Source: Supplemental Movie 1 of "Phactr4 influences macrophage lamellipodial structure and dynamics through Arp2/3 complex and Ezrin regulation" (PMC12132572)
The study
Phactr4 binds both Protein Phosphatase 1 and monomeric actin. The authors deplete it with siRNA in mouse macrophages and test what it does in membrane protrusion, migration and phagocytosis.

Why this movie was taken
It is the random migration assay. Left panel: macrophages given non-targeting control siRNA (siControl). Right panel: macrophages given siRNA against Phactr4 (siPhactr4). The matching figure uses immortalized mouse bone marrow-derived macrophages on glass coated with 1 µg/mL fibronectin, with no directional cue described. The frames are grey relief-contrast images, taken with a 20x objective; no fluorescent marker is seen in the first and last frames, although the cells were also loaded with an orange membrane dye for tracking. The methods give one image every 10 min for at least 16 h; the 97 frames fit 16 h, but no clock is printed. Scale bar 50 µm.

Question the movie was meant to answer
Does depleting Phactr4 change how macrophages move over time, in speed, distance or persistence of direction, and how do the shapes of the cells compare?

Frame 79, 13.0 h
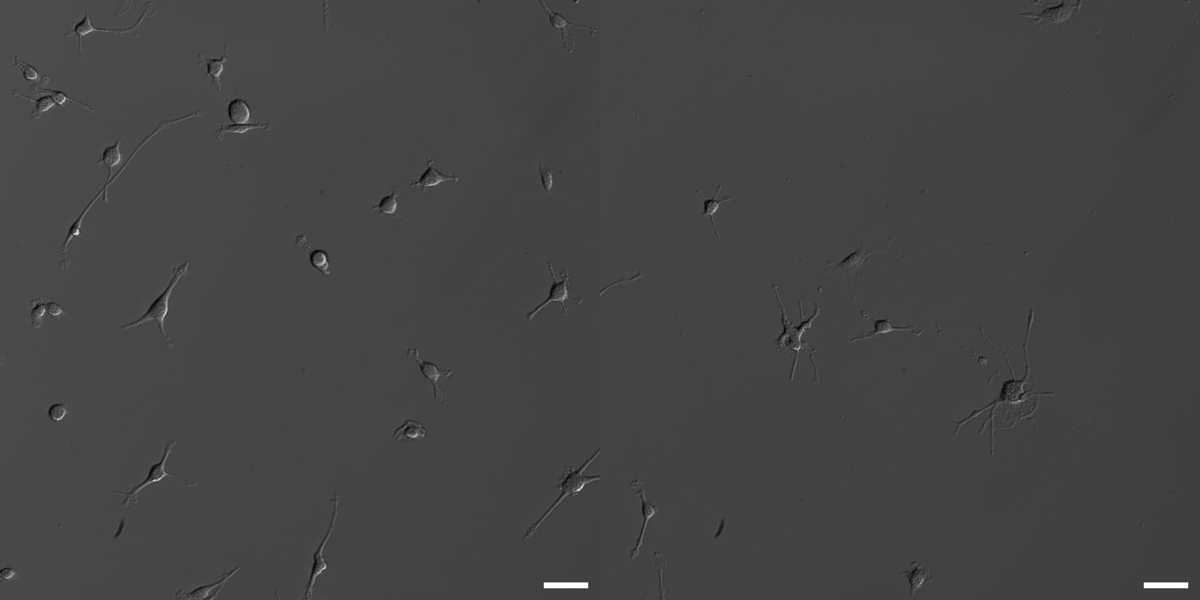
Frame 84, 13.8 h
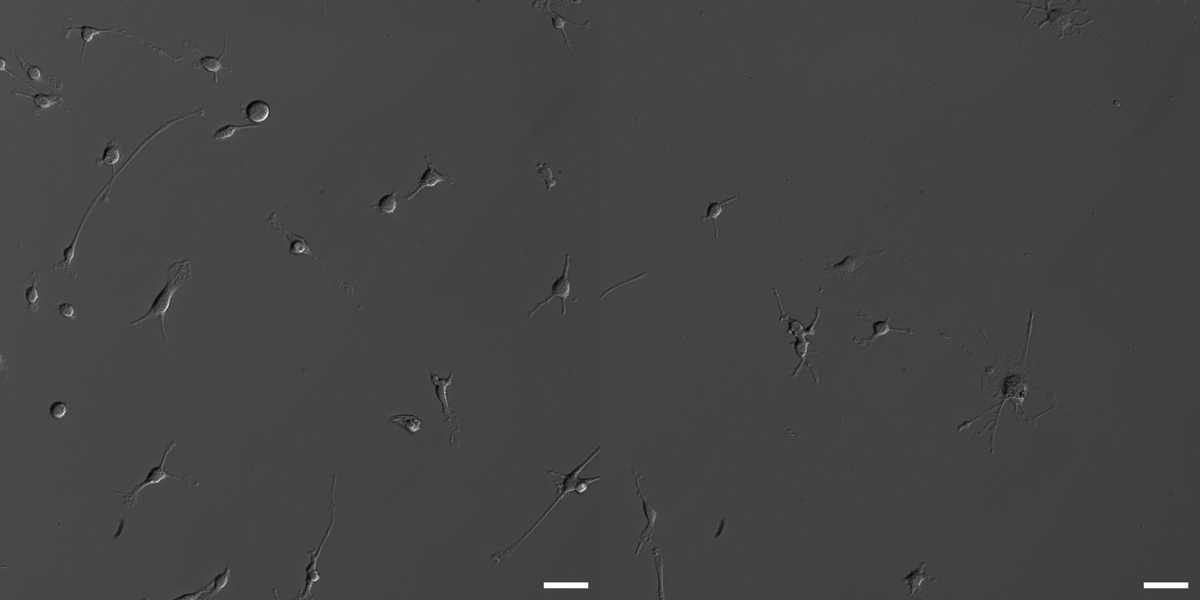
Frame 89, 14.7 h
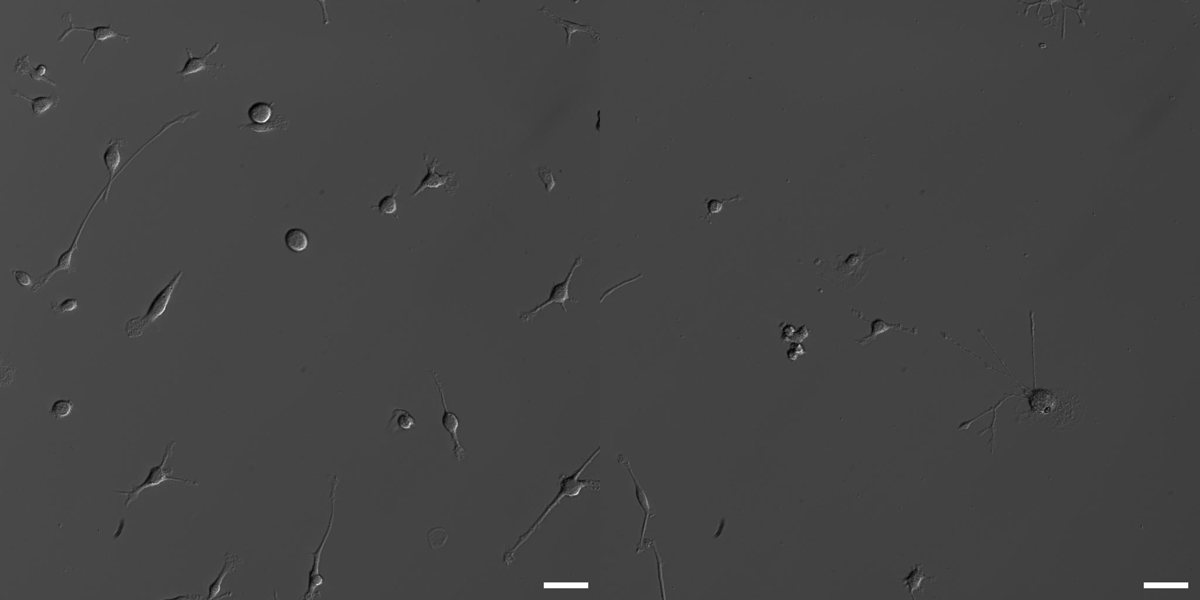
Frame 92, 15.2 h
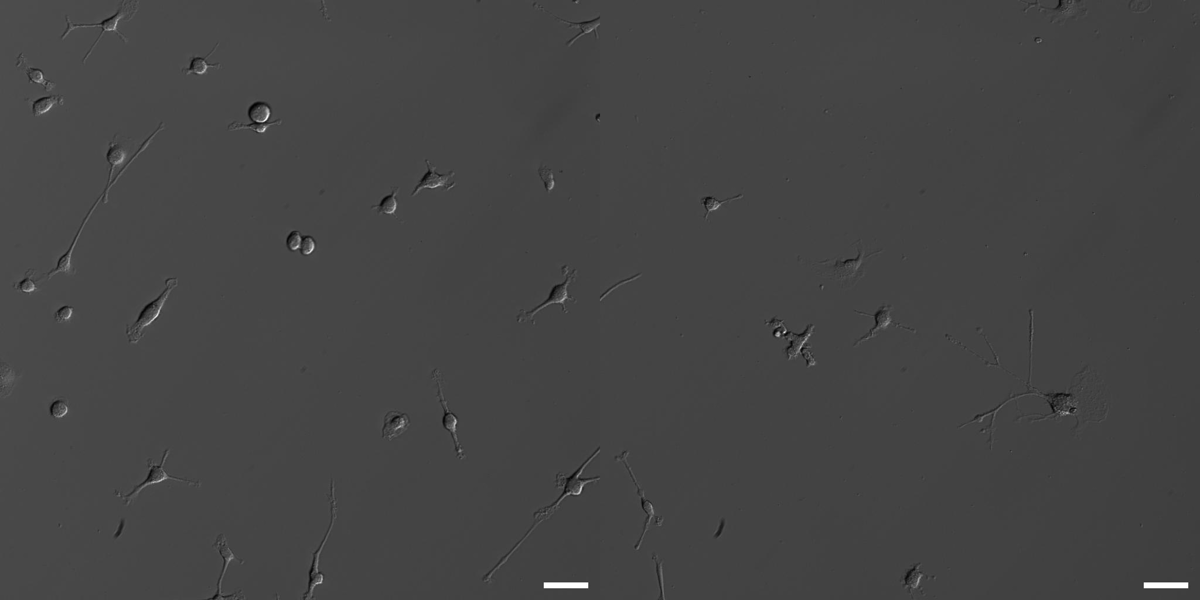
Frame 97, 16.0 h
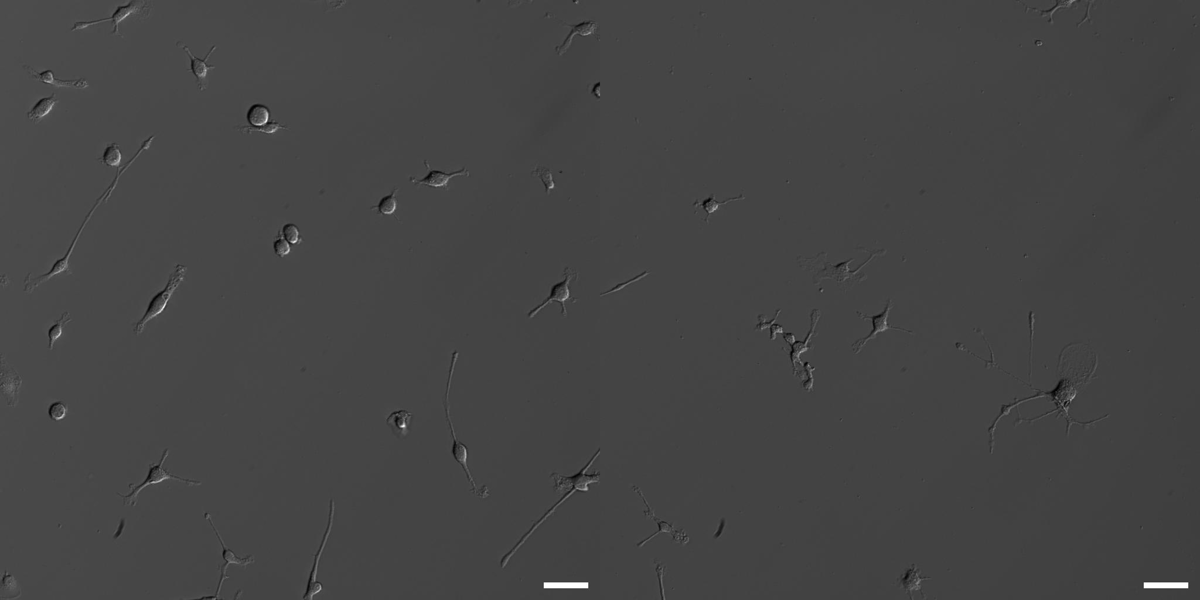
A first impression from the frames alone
Depleted cells rebuild branched arms after rounding has erased the old ones. The cluster held crooked arms for almost 14 h, lost them and rounded by 14.2 h, became several smaller bodies by 14.5 h, then put out jagged, branching processes again by 15.0-16.0 h. Rounding acts as a natural reset. If branching were only leftover stuck adhesions, it should return slowly or as a simple shape. Its quick return suggests (inference) that branching comes from how protrusions are built after Phactr4 loss. The control daughters of the central spindle cell stay mostly round over a similar time, but this is one event per condition.

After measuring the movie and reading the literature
Divided cell regrows one arm in place
One two-lobed Phactr4-depleted macrophage drew in its arms, became about four bodies and spread again within 90 minutes, with one arm back at its old tip; one event cannot show whether losing Phactr4 caused the new branching.

This rests on 1 siPhactr4 event against 5 control divisions in one movie. Tests that the claim needs could not be run: DNA marking, adhesion marking, more depleted divisions and rescue.

The event is real. The central depleted object has two lobes for hours. At frame 85 its arms shorten, at 86-87 it is two ovals, and at 88 about four compact bodies. These grow from 874 to 1889 pixels in 90 minutes, so division fits better than death, though mitosis is inferred.

The reset is incomplete but not absent. Small knobs are seen at frames 86-87. The arm count nevertheless falls to 0 at frames 88-91, which speaks against a stub kept throughout. Solidity is 0.81-0.83 before the split against 0.96-0.97 in 4 of 4 controls, but at the split 0.91 against 0.93-0.94; the two-lobed form alone could explain it. One arm, the north-east, ends within about 2 pixels of its old tip. Over the whole object, 2 of 12 frame pairs overlap the old footprint more than all 35 rotations; 10 do not. Other pieces are jagged on partly new ground. Regrowth from old sites is therefore shown for one arm and only suggested for the rest.

The control comparison is mixed, and part of my first version was wrong. Control A's late mask had merged with a neighbour, so its arms and footprint result are withdrawn; by eye its daughters are simple. The depleted cell re-spread in 30 minutes; 0 of 5 controls were faster, and the one that tied (E) had already split at frame 1. Only E reached 3 or more arms within 90 minutes, and its daughters were spindles by frame 10. This favours the first reader's contrast. But up to four bodies are pooled against two, no control began with two lobes, and n is 1.

So the reading that branching comes from how protrusions are built is neither shown nor excluded. The logic that rounding wiped the slate clean is weakened, because an arm returned to its old place.

The paper reports the branched shape and counts primary protrusions; its migration figure shows no division. I did not view Figures 3-5 or the supplementary images. The nearest known result is footprint memory through retraction fibres (PMC7614879), then division with processes kept (PMC7619237). What remains new is one anecdote, worth a count of many single-lobed divisions per condition.

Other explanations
1. Branching is built in after Phactr4 loss (first reader). For: 7-8 skeleton ends at f94-97 against 4-6 in E over f5-f12 until f11 and 2-4 in B-C within 90 min; 4 of 5 controls do not reach 3 arms while followed, and E's daughters become spindles. Against: up to four bodies are pooled here against two in controls; the reset is incomplete; a two-lobed cell is not matched by any control. About 0.35, and it can hold together with the best reading.
2. Apoptosis: blebby bright bodies at f88-90, but they re-spread and make arms. About 0.05 for the whole; one lower piece may be dying.
3. Two neighbouring cells dividing together by chance: about 0.2; does not alter the main point.
4. Poor rounding caused by Phactr4 loss: 0.81-0.83 against 0.96-0.97, but n=1 and two lobes alone lower solidity. About 0.15.
5. Artefact of drift, focus or repeated frames: about 0.02.

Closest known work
Nearest: PMC7614879 (opened): retraction fibres keep a memory of shape and daughters re-occupy the mother's footprint (MCF10A, Ras). Same: regrowth on an old site. Differs: cell type, no Phactr4.
PMC7619237 (opened): endothelial cells can keep interphase shape and processes through mitosis. Same: incomplete rounding. Differs: here nearly all arms shorten.
PMC12132572 (source, opened): branched shape of depleted macrophages.
Seen only as search results: PMC2669054 (multinucleated tumour cells), PMC10165398 (rounding and ERM). Searches 32 and 37 showed no Phactr4 paper on post-division shape.
Left as new: one anecdotal example in a Phactr4-depleted macrophage.

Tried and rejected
Earlier claim that 'some control daughters branched just as fast' rejected: A was a merged mask after +70 min, leaving only E, whose split time is unseen.
Control footprint: A withdrawn (merged masks). C: 0.19-0.38 overlap, 1-15 of 35 rotations as high, no pair beats all.
Control large round cell at (258,118) never splits, left out. Phase correlation for drift was unstable because cells move; debris dot used. Control D is followed for only 50 min, E from an unseen start. Movie 2 gave no usable event.

